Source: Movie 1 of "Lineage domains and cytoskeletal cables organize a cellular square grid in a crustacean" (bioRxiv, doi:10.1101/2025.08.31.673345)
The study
The authors ask how cells of the early embryonic ectoderm (the surface epithelium) take on their shapes and arrangement, and how this relates to cell lineage and mechanics. They use long-term live imaging, cell tracking, staining, laser cuts and drug treatment.

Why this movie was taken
It is a basic whole-embryo record of unperturbed development (Embryo 1), also used for cell tracking. The embryo was injected at the 1-cell stage with mRNAs for Lyn-EGFP (plasma membranes, the only channel shown here) and H2A-mCherry (nuclei, shown in Movie 2). Single panel; in the supplied frames signal appears dark on a light background. Each frame is a maximum intensity projection through half of the embryo, from a fused multiview lightsheet volume. There are 319 frames, 10 min apart (about 53 h in total), played at 9 frames per second. The legend says it starts at the 8-cell stage, but also equates the first frame with a figure panel labelled 16-cell, so the exact start is unsure. No clock or scale bar is visible in the supplied frames; the orientation of this view is not stated.

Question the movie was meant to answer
How do the number, size, shape, position and arrangement of cells at the embryo surface change over roughly the first 2.5 days of development?

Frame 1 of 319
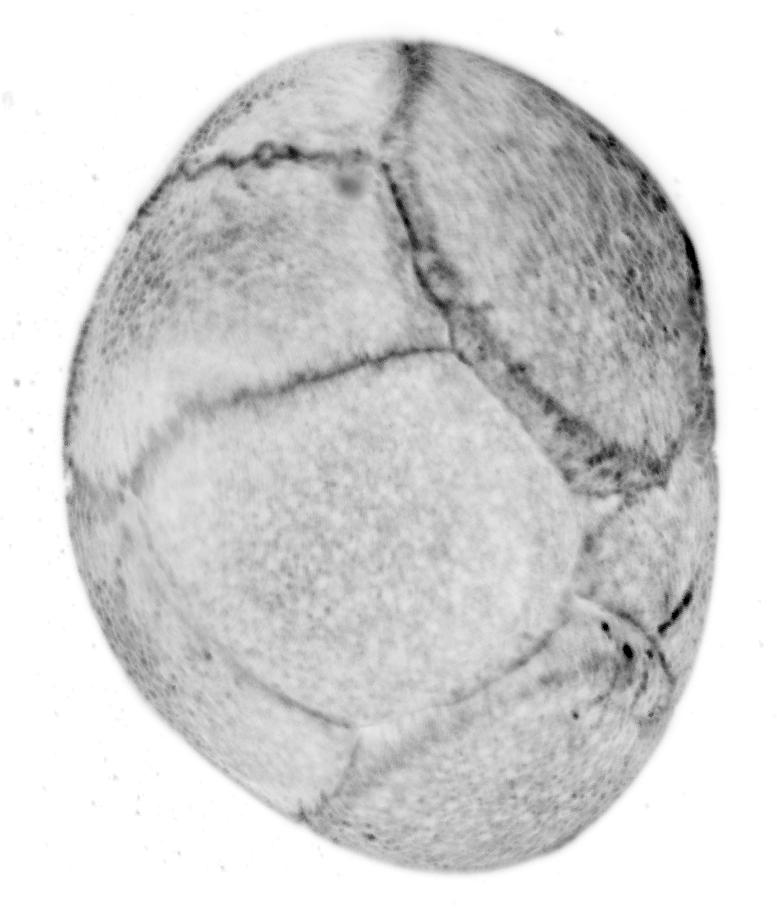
The embryo is still a ball of a few very large, yolk-filled blastomeres, with no epithelium yet. About seven or eight outlines are visible on this half, which fits the 16-cell stage better than the 8-cell stage, although the hidden side prevents a full count. Known work shows that *Parhyale* cleaves completely and that its third division is unequal, giving four macromeres and four micromeres whose fates are already largely restricted to particular germ layers, with three macromeres founding most of the ectoderm. The cells here are indeed unequal, with smaller ones wedged among broad neighbours on one flank, but I cannot assign lineages from this view.

Lyn-EGFP, anchored in the plasma membrane by lipid, marks the contacts where two membranes meet. Some contacts are nearly straight; others are ruffled and carry small rings, probably membrane folds or blebs. The wide band beside one large cell is probably a slanting contact face flattened by projection. Mottling across the free surfaces may reflect microvilli or membrane folding.

With little growth expected, repeated division should partition this volume into ever smaller cells. The movie asks how division, movement and mechanical interactions turn these few blastomeres into a patterned surface ectoderm.

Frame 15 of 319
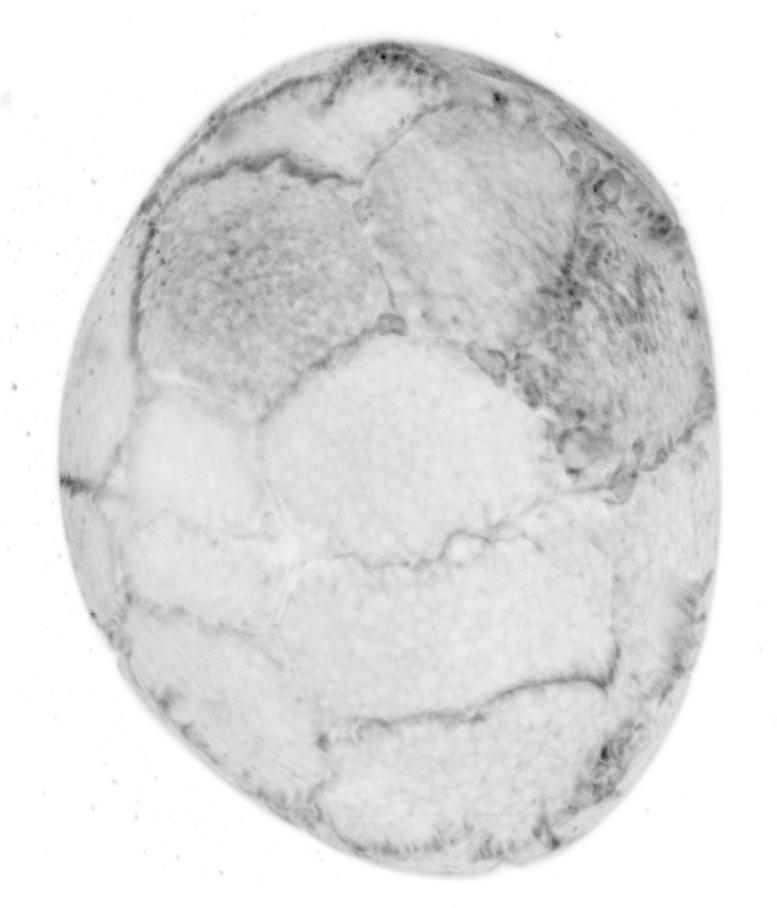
The blastomeres are in fast cleavage, partitioning the same egg volume, and the outlines on this half roughly double to about 15. The broad central cell shows two divisions. By about 20 min it has cleaved off a much smaller daughter. By about 2 h the large daughter splits along a nearly perpendicular plane, and the small one appears to split alongside it. That suggests a cycle of about 100 min with little time for growth.

Neighbours keep similar but not identical time. The large adjacent cell gains a ruffled far border by 50 min, probably from a division toward the hidden side, and divides visibly only at 140 min, slightly after the central cell in both rounds. Local cell-cycle clocks could explain this.

The new contact beside the small daughter is deeply fringed at 50 min and much smoother by 90 min. This supports membrane folds, probably surplus membrane from cytokinesis being absorbed. Ruffling on older contacts too may reflect mitotic rounding loosening adhesion.

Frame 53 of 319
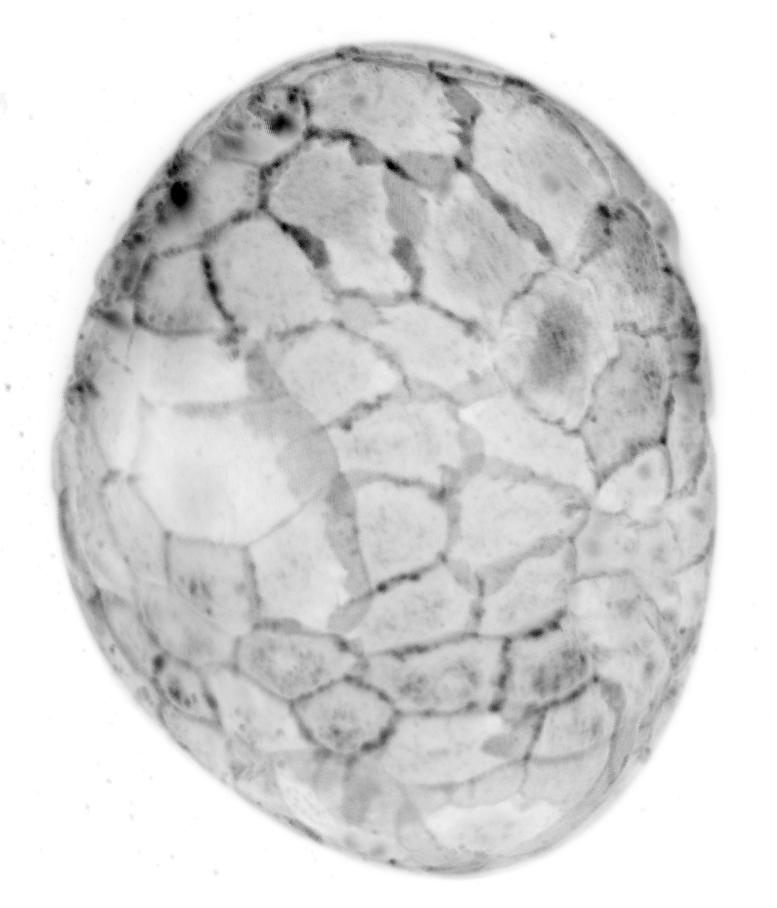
Cleavage continues to partition the egg, but the blastomeres are falling out of step, and they now appear to be changing how they meet. Outlines on this half rise from about 15 to over 50 in some 6.3 h. Cells in the lower half subdivide ahead of the central pair above them. By contrast, many central cells show no clear division between about 6.5 and 7.7 h, and a large pale cell on one flank stays bigger than its neighbours. This probably reflects lineage-specific lengthening of the cycle.

Contacts that were mostly thin and fairly straight at 6.5 h become broad, scalloped bands by 7.7 h, and some widen further. Lamellipodium-like sheets overlapping neighbours would fit the jagged edges, suggesting that cells are starting to spread and become motile. Steeply slanting contacts, or gaps exposing deeper membrane, could look similar in projection. In known *Parhyale* development, cytoplasm segregates from yolk around this period, before gastrulation; reshaping during that separation could contribute.

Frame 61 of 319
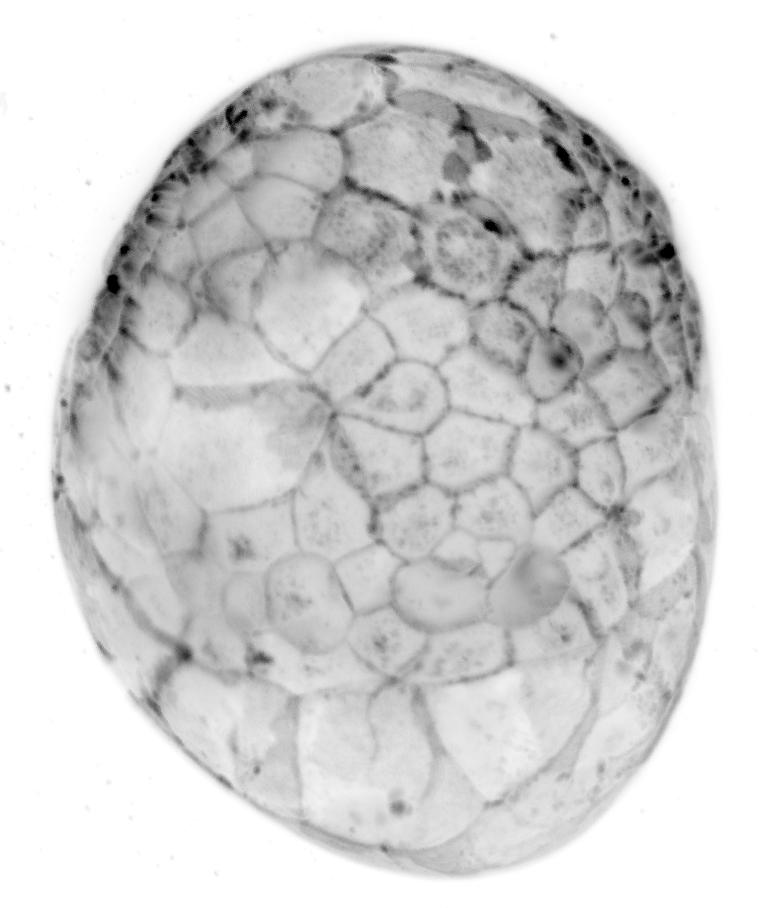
The embryo is starting to separate into a compacting sheet and a broader, thinly spread population, while division continues in patches. Over 80 min, many central cells lose surface area and gain polygonal outlines with no division that I can see. Their scalloped bands narrow to thin contacts, so those broad borders were transient; closing overlaps or gaps would both fit. Cells below the centre shift toward it, and large pale cells come to occupy the trailing side. Because the large cells opposite barely move, whole-embryo rotation is an unlikely sole cause. Contraction, stronger adhesion or deepening of the cells could draw the sheet together. In known *Parhyale* development, ectoderm cells later gather into a germ disc, and this may be its beginning.

Divisions are regional: a large rounded cell on one flank splits within 10 min, then cells on the opposite shoulder divide. Cells below the centre swell into smooth domes about 40–60 min in, consistent with mitotic rounding. The large pale flank cell stays undivided, supporting a longer cycle.

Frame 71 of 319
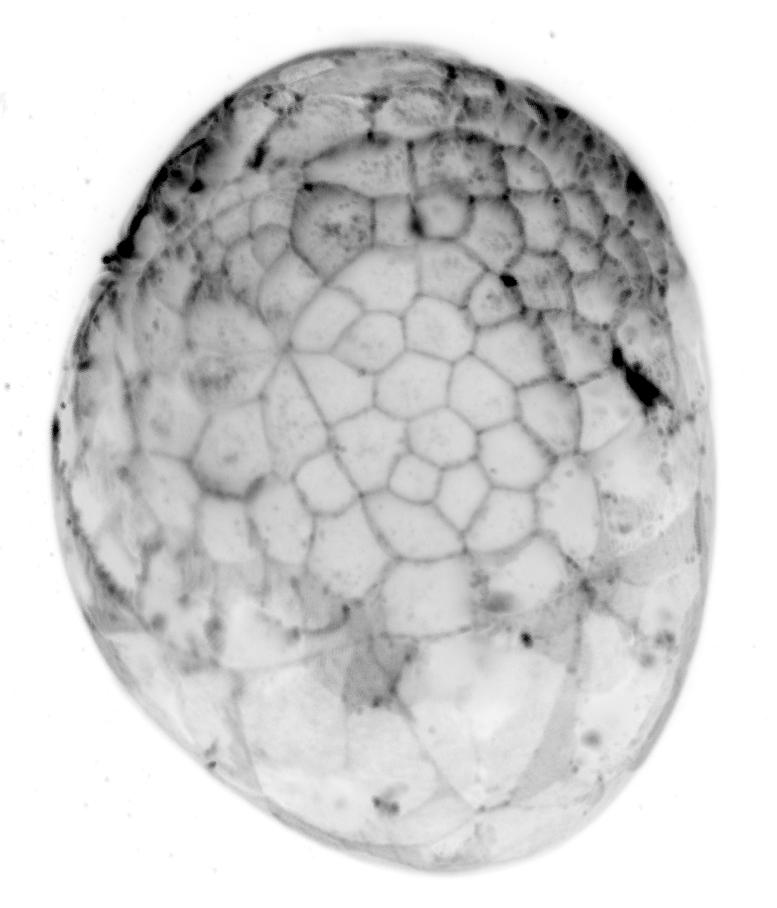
The forming sheet keeps gathering, and cells around it now join the compaction. Trailing cells shift farther than central ones while the large cells opposite barely move, strengthening the case for convergence. On the upper shoulder, two broad cells shrink their surfaces, close the wide membrane-rich space between them and become polygonal. Stippled, ring-like Lyn-EGFP patterns accompany this shrinkage; folds or microvilli storing surplus membrane would fit, as would a membrane-rich layer beneath the surface. The large pale flank cells also shrink, so their earlier lag did not exclude them from compaction.

A scalloped, multicellular border from the flank rosette becomes nearly straight, probably through tension or differential adhesion; it might also separate lineages.

Division continues during gathering: one ring-patterned shoulder cell becomes smooth and round, then divides within about 10 min, while its neighbour does not. Dense membrane signal collects beside the sheet, possibly shed material or crumpled cells; it does not establish ingression.

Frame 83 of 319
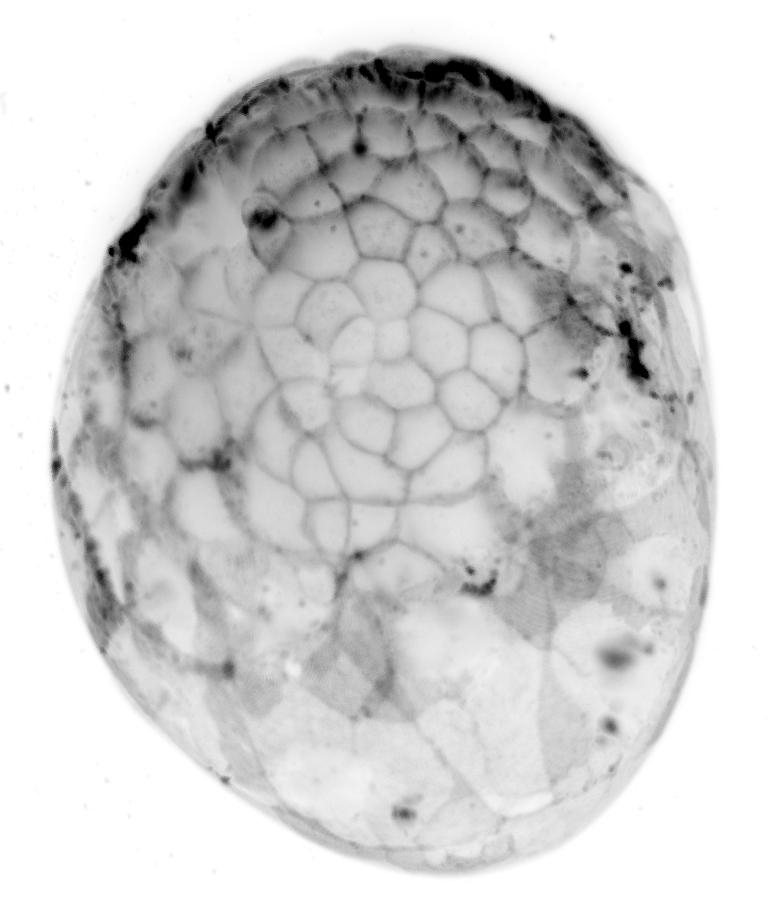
The gathering sheet keeps dividing, including at its margin, where a cell that held back now enters mitosis. The stippled shoulder cell that did not divide earlier shrinks its exposed face, rounds into a smooth ball by about 80 min and cleaves at about 100–110 min into two lobes. A cleft dense with Lyn-EGFP lies between them and is still dense at 2 h. The shrinking face was therefore mitotic rounding, and the cell's cycle ran about 2 h behind that of the neighbour that divided first.

A second stippled cell nearby rounds up by 40 min and divides by 60 min, so stippling again precedes division; surplus membrane held in folds or microvilli would fit. It is not a sure sign, because a stippled cell beside the flank rosette stays undivided. The rosette vertex persists and its cells remain exposed. In known *Parhyale* development gastrulation begins near this age, but I see no cell leave the surface.

Trailing cells keep moving toward the shoulder while the large opposite cells hold place. Between them, darker angular patches spread, probably overlapping or thinly stretched membranes.

Cells along the straight border round and divide, and the border bends, so its straightness was transient. By the end, pale new outlines in the central sheet suggest another division round starting.

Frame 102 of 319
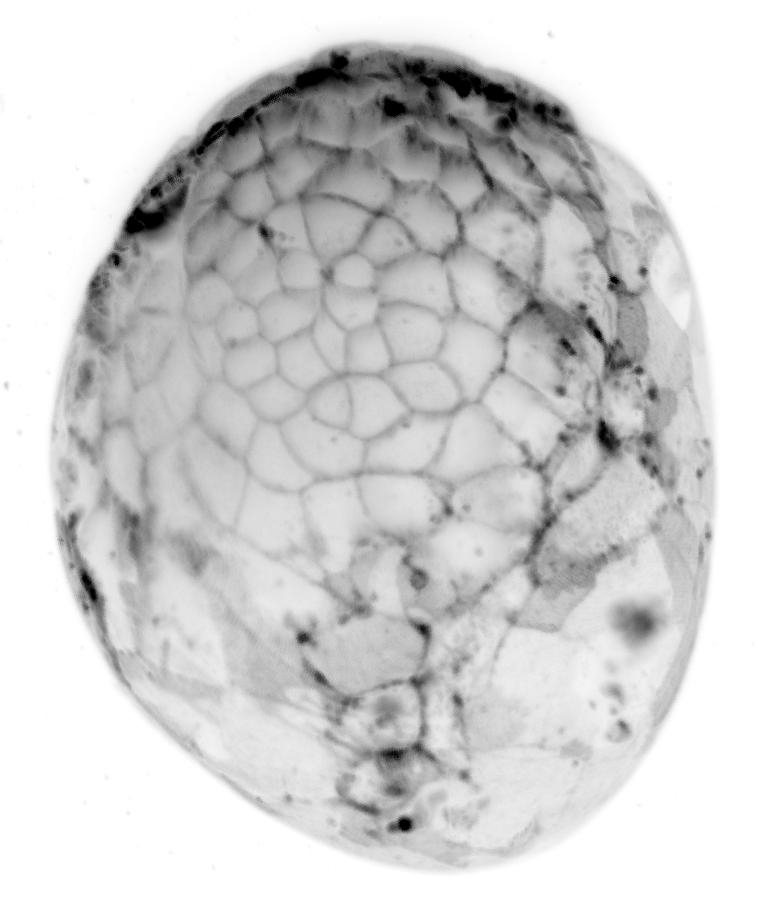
The forming sheet is becoming a more continuous epithelium, while cells at its margin are recruited or contract against it. The pale outlines flagged earlier resolve into a cluster of small daughters within 30 min, so a division round did begin. Other central cells hold off, and new small or pale cells appear near the upper shoulder only around 2.7–3.2 h, so cycles remain patchy.

The dense cleft between the two shoulder daughters fades within about 1 h. One daughter stays visible as a darker-faced cell at the sheet's edge and broadens by about 3 h, while the edge itself shifts away from this view. The dense membrane therefore marked a recent division and then relaxed, with no sign that a cell was taken inside.

Change is fastest at the border with the large opposite cells. Membrane-rich spots line it midway; then, in the last 30 min, several cells beyond it become compact with thick, beaded outlines, and fine straight strands lead into one neighbour. Strong contraction pulling on stretched neighbours is a likely cause, though myosin is not shown. One angular patch now looks like a discrete polygonal cell, weakening my suggestion that such patches are just overlaps.

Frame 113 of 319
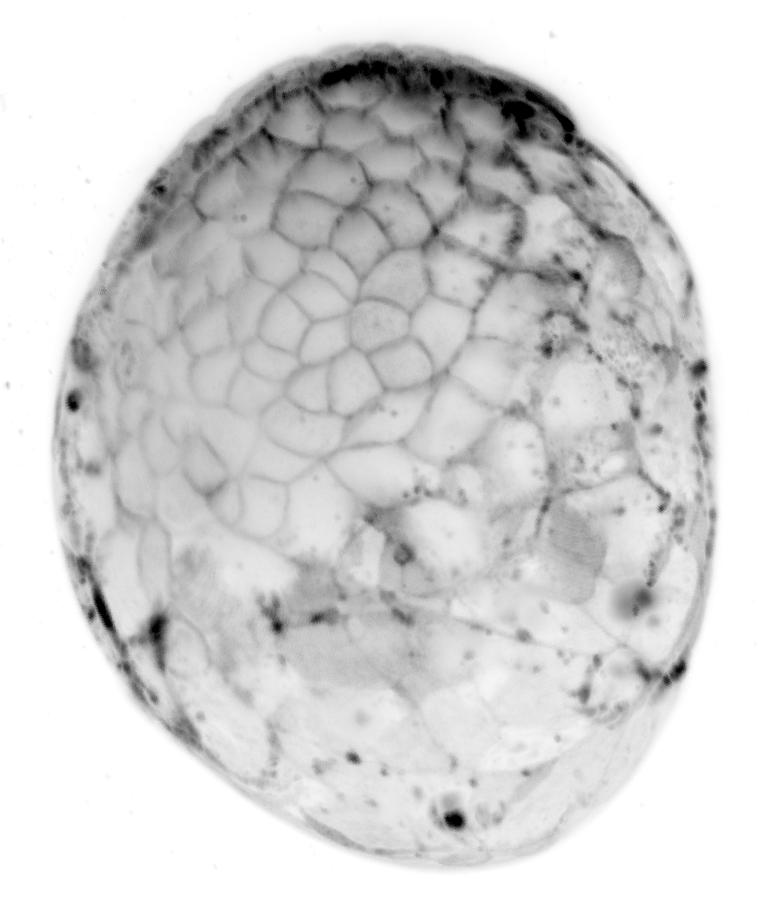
The cells around the forming epithelium are contracting and re-spreading in turn, while the sheet itself stays polygonal. Just outside its margin, a broad stippled cell shrinks within about 20 min into a small body with dense, beaded edges. From about 40 min it re-expands, and by about 90 min it, or a neighbour in the same place, is broad and pale. The compact cells farther from the sheet also spread out over the first 40–50 min, and others on the periphery look briefly compact later.

This corrects my reading of those compact cells as recruited to the sheet: their contraction was mostly transient. Pulses of cortical actomyosin are a likely cause, with Lyn-EGFP-rich edges marking folded membrane that unfolds on spreading. Rounding for division is possible, but I see no clear daughters. Fine strands beside the re-expanding cell suggest that it stays attached to, or pulls on, its neighbours.

Some central cells finish with denser membrane signal across their faces, which could reflect folding or a layer below; none visibly sinks inward.

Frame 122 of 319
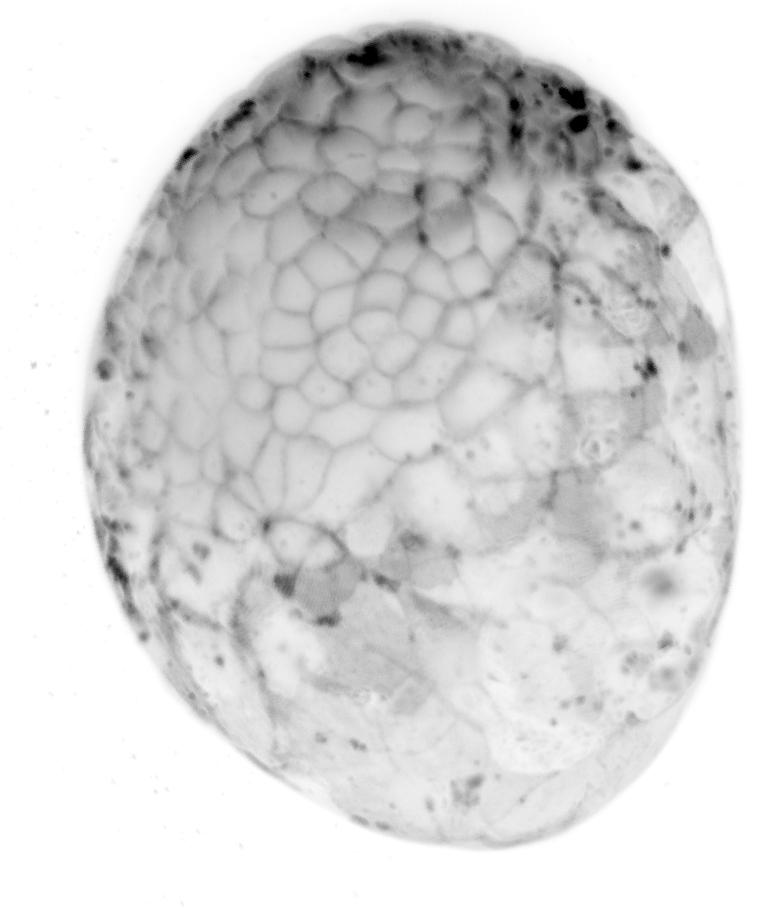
The epithelium enters another patchy round of division, so its centre becomes a mosaic of smaller cells. The central cells with dense faces I flagged in the last note start splitting within 20 min. Neighbours follow, giving clusters of small, rounded daughters by about 60 min, while other cells develop dense faces later. This corrects my suggestion of a layer below: the dense Lyn-EGFP mostly marked cells about to divide, probably because mitotic rounding folds the outer membrane. Daughters settle into polygons within roughly 20–40 min, so the sheet stays continuous as it subdivides.

The margin behaves differently. On the upper shoulder, broad cells narrow against the sheet and dense bodies accumulate, which fits continued contraction, although shed material is possible. At the lower margin, a membrane-rich cell draws into a compact, angular shape with dark corners and remains so, unlike the transient contractions seen earlier. No cell is convincingly seen sinking inward. The last 10 min include a whole-embryo shift, so I do not read that displacement as cell migration.

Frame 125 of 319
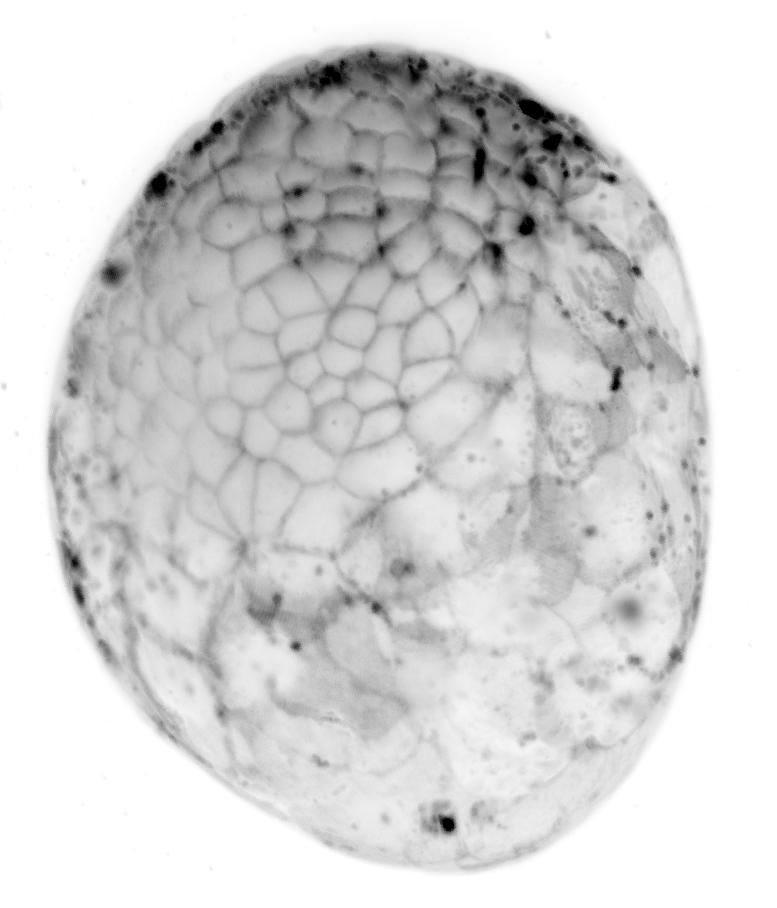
The division round now reaches the sheet's edge while its interior keeps subdividing. On the upper shoulder, the broad, grainy-faced cell at the margin splits within 10 min into small pale lobes flanking a membrane-rich cleft, which condenses into a dense wedge by 20 min. The lobes persist beside the wedge, so this is most probably cytokinesis. The stippled cell next to it changes in the same way in the last 10 min: its broad face gives way to a small pale cell beside a second dense focus. Membrane gathered between sisters would explain both foci. Only one daughter is clear in the second case, so contraction without division remains possible there. No cell is seen to sink inward.

At the lower margin, the compact cell I described as remaining angular now narrows to an irregular dense strip while pale neighbours spread nearby; it may be collapsing or being covered.

Inside the sheet, dense-faced cells give way to smaller polygons with Lyn-EGFP-rich corners, consistent with the continuing division round. The whole embryo shifts and probably turns, so the movement of upper cells into view is not evidence of convergence.

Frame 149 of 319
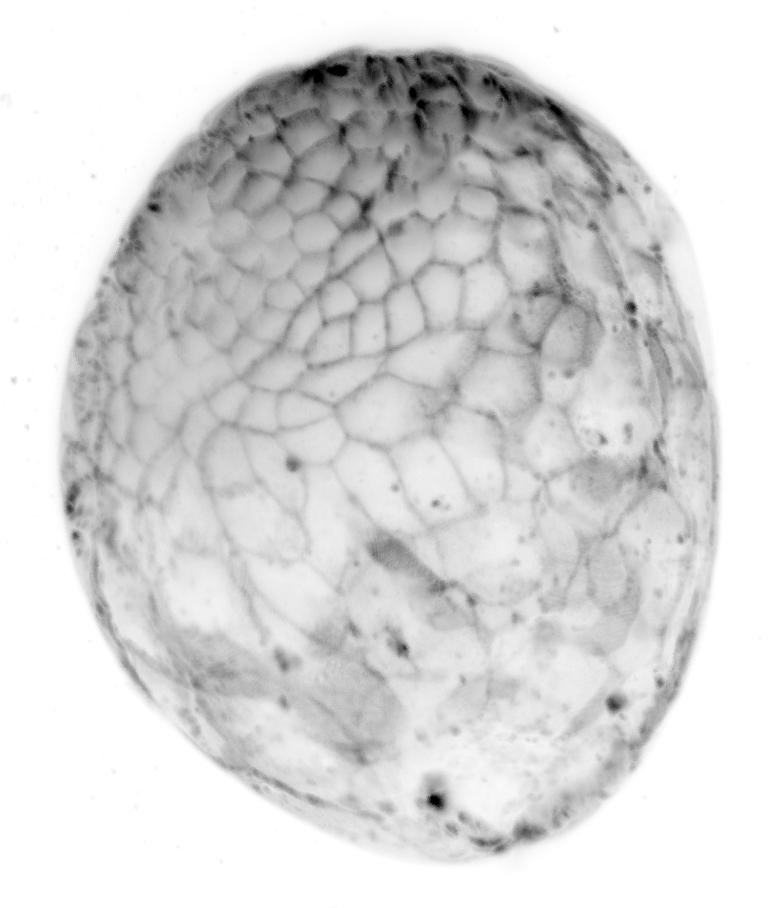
The epithelium extends its organised area over about 4 h, mostly by taking in or tightening contacts with broad marginal cells. Beyond its lower edge, blurred pale surfaces acquire thin, continuous outlines and become large polygons abutting the smaller central cells. From about 2.7 h, cells along the flank-facing part of this edge lengthen and fan toward the periphery. Tissue tension or directed crawling could stretch them so, and no lineage is implied. Small rounded cells appear near the opposite flank at about 2.8–3.2 h, so local division also contributes.

On the upper shoulder, the dense foci loosen over about 40–100 min as the cells beside them flatten into pale polygons, which is what membrane gathered between sister cells should do after division. Below one of them, a triangular, membrane-rich patch forms, and two denser-faced cells lie there by the end; overlapping margins or folded membrane could explain it.

At the lower margin, the dense strip stays a thick, curved band for about 1.7 h, then thins to a few small dark spots by about 3 h as pale cells take its place. Collapse or covering by neighbours both fit. A separate dense strip appears between other pale cells in the last 40 min.

Several central contacts line up into short rows, perhaps through shared tension; whether these persist is unclear.

